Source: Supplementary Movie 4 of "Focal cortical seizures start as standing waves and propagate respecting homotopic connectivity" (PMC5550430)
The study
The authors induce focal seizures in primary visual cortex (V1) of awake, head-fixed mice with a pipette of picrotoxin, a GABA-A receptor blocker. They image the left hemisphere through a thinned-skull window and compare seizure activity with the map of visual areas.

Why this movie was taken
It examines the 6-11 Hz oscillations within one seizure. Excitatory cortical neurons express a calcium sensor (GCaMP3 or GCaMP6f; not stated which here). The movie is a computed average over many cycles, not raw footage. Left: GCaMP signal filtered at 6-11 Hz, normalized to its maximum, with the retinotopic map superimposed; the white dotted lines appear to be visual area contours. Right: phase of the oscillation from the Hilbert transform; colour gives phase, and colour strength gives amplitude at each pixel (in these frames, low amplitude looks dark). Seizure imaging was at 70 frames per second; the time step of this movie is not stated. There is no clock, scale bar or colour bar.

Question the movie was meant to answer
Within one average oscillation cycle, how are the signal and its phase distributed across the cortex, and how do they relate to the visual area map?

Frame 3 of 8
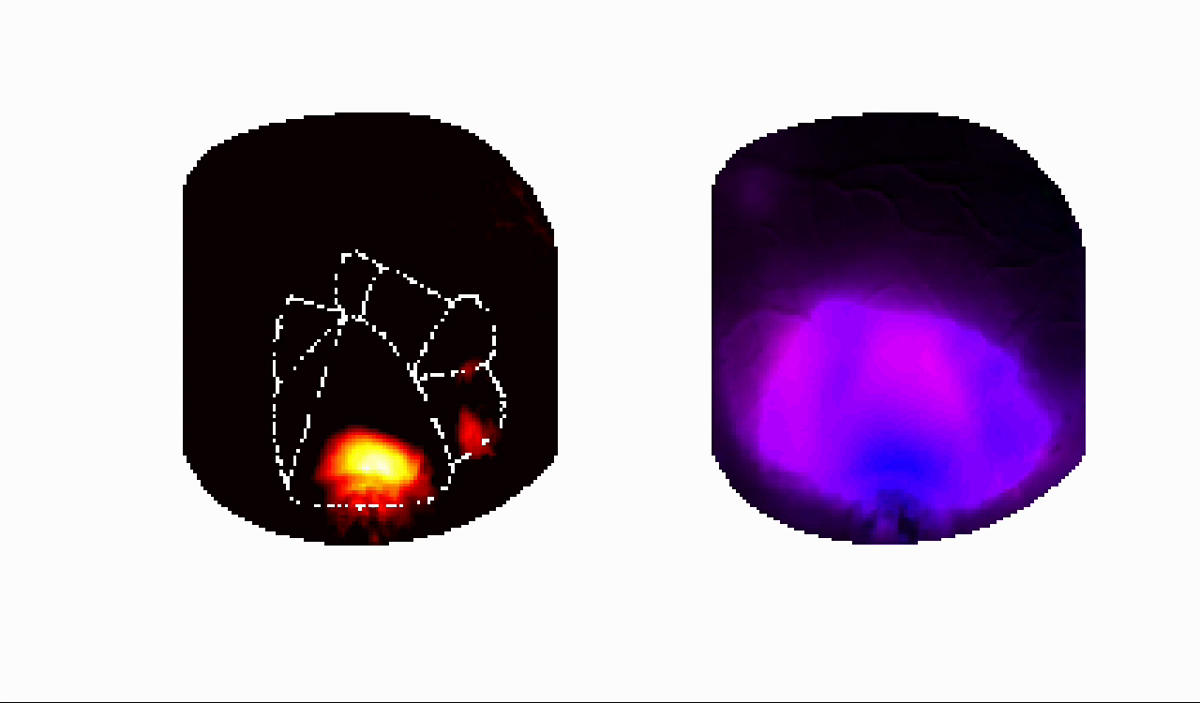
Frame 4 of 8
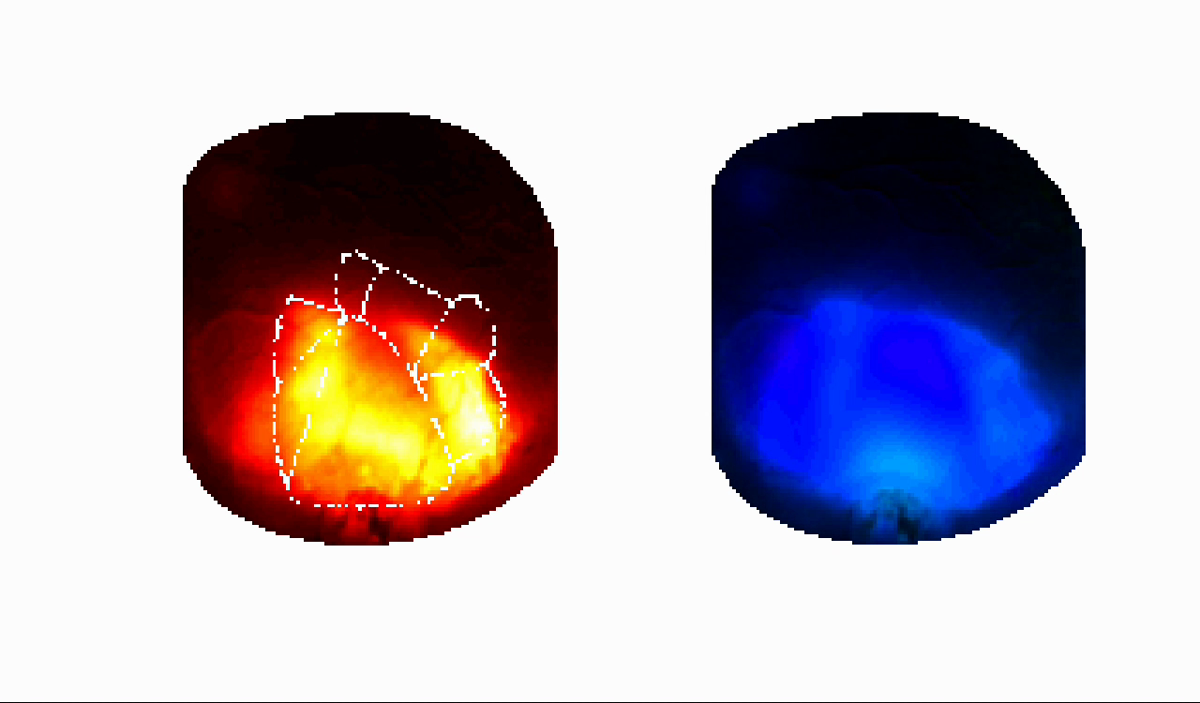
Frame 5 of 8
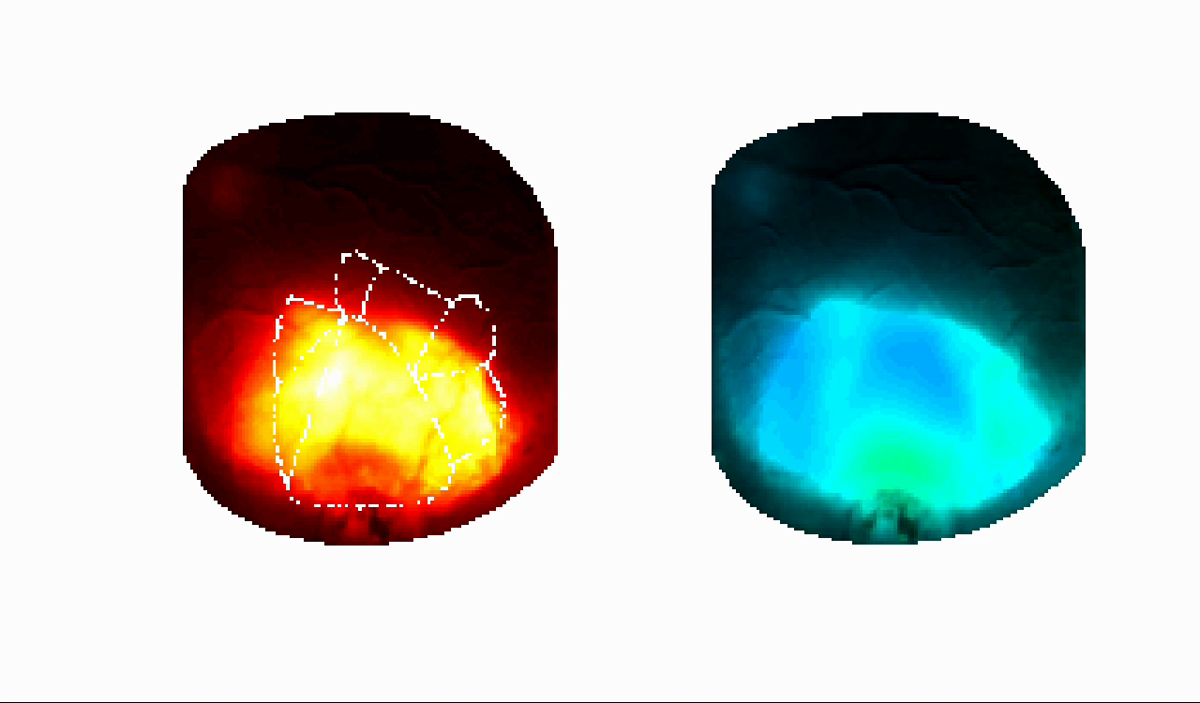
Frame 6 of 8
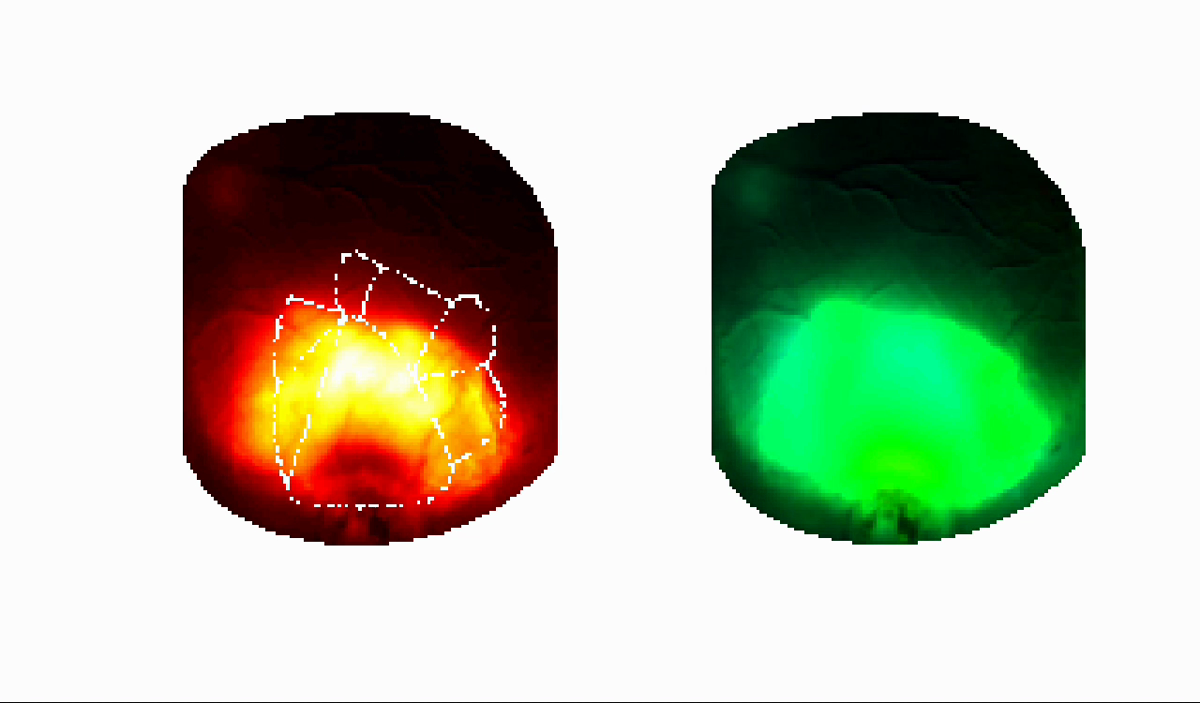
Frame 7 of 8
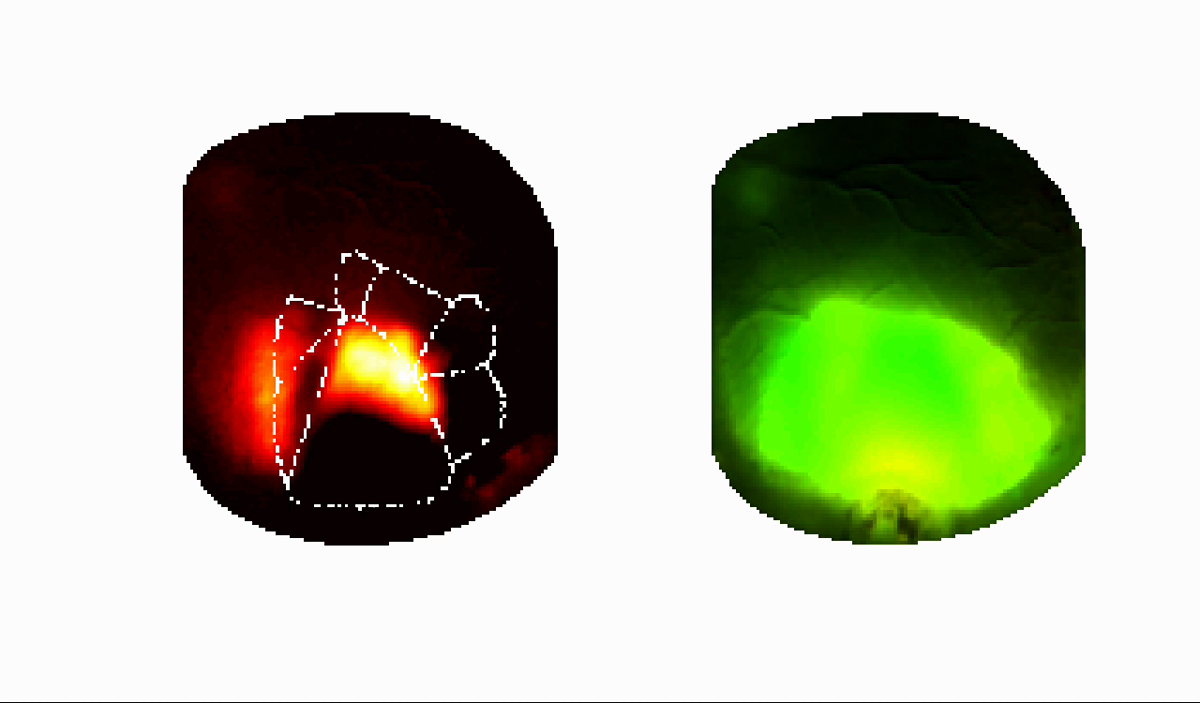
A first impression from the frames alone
The two borders of V1 have opposite phase profiles: lag is lowest near the medial border and highest near the lateral one. On the lateral side, posterior V1 and LM rise early as two foci, while the V1-LM border between them lags (frame 3; notes: LM about 15°, border about 26°). On the medial side, the border strip is ahead of the tissue on both sides. It fills early in frame 4 and lies dark between two late foci, anterior V1 and the outer flank, in frame 7. A simple radial wave in a uniform sheet would not give an extremum at each border. Retinotopy reverses at borders between visual areas (established), so a phase that depends on retinotopic position would fold at each border. That this fold explains both signs is inference. Shared thalamic drive could give the same pattern.

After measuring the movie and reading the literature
Seizure rhythm timing folds near visual area borders
In one average cycle of a mouse seizure, each rhythmic wave arrives late along the outer edge of the primary visual cortex and relatively early in a strip near part of its inner edge, a pattern the authors already plotted and linked to the map of visual space.

What could not be tested comes first. The claim that retinotopy causes the folds needs a seizure started at another retinotopic position and an elevation map. Neither is available, so cause remains inference. The data are one cycle average from one seizure in one mouse.

Picrotoxin was placed in posterior V1. I decoded the phase of the 6-11 Hz rhythm from colour, and the lag map is nearly identical in all eight frames. On the lateral side the claim holds: the V1-LM border is later than the tissue on both sides in 10 of 12 rows, with the ridge just inside V1 and LM earlier. On the medial side it must be narrowed. There is an early strip, 13-18° (about 4-5 ms) ahead of its neighbours at mid-height, but the drawn border is earlier than both sides in only 6 of 14 rows. The strip runs mostly on the PM/AM side, about 0.2 mm medial on average, and posteriorly lag simply falls towards the focus. It is later than LM and than the focus. Frames 3 and 7, apparently scaled to their own maxima, exaggerate these small delays (inference).

I aligned the azimuth map from Movies 1 and 2. Distance explains 40% of lag variance, azimuth 26%, both 65%; beyond the focus distance explains almost nothing and azimuth 45%. Only 2 of 500 random smooth maps matched the overall gain from azimuth, and 19 of 500 the lateral gain. On the medial side 37 of 500 did, so azimuth is not established there, and the fit depends on registration. The anterior strip lies where plotted azimuth is nearly flat. A misplaced border, a smoothed map, elevation or a special PM/AM route could account for this.

In Movie 3, 7 of 10 epochs show the overall lag pattern but only 3 of 10 a clear medial trough. It may be the same seizure.

The source paper already plots this. Fig. 6 covers nine seizures in three mice, and Fig. 6f contains what looks like this map. The text links delay to retinotopy. In peer review the authors plotted a PM-V1-LM profile of slow invasion delay, extended the phase claim to PM, and conceded that the V1-PM border is hard to find. Supplementary Fig. 8 shows spiral waves, not this pattern. Retinotopic organisation medial to V1 is described elsewhere.

Verdict: a real pattern with corrected geometry, already in the source paper. Only a weak anterior medial residual is left unexplained.

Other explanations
1. Simple radial wave: under 5%. Lag is not monotonic with distance; distance R2 0.03 beyond 90 px.
2. Shared thalamic drive with the same retinotopy: about 10-15% as main cause; untestable here. The authors told reviewers they had added thoughts on thalamic relays.
3. Border misplacement, misregistration or smoothing of azimuth: about 45% as the reason the trough is off the border. Contours come from alignment to a reference map, the authors say the V1-PM border is hard to find, and the medial fit improves when the map is shifted.
4. Vessel or optical artefact: about 5%. No matching feature in the brightness panel and no match to the diagonal vessel in Fig. 1g, though that may be another mouse.
5. Display scaling: not the source, since hue shows the pattern in every frame, but it exaggerates frames 3 and 7.
6. Early drive to PM/AM independent of visual-field position: about 10%; fits the anterior residual, needs a moved focus to test.
7. Spiral waves mixed into the average: about 5%. Supplementary Fig. 8 shows them early and late in a seizure, with low phase variance in between.

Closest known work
PMC5550430 (source, opened; checks, figures and review file): same pattern plotted and the same retinotopic account. What is left: the opposite extrema are not named, phase is not regressed on distance and azimuth, and the anterior medial mismatch is not mentioned.
PMC5218535 (retinotopic map of mouse cortex, passages opened): PM, AM and further medial patches, and mismatch between architectonic and retinotopic V1 borders; no seizures.
PMC11737237 (seizure networks, passages opened): cites the source; S1-M2 and callosal nodes, no retinotopic phase analysis in the passages read.
PMC3405032 (waves across the cat 18/17 border; title and opening only) and PMC9376099 (travelling waves in mice; title and opening only): evoked waves, not seizure phase folds.

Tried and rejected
Distance-only model: rejected beyond the near field. Noise in single frames: rejected, though frames are not independent. Vessel or brightness artefact: no match. Minimum exactly at the drawn medial border: 6 of 14 rows only. Trough stable through a seizure: 3 of 10 Movie 3 epochs. Azimuth as proven cause of the medial strip: 37 of 500 random maps do as well. Limits: azimuth was recovered from a small colour map with overlaid contours; its value at the focus decoded as 60° where gradients are steep, against about 100° in the text for the Fig. 5 example. The first regression call failed on syntax and was rerun.

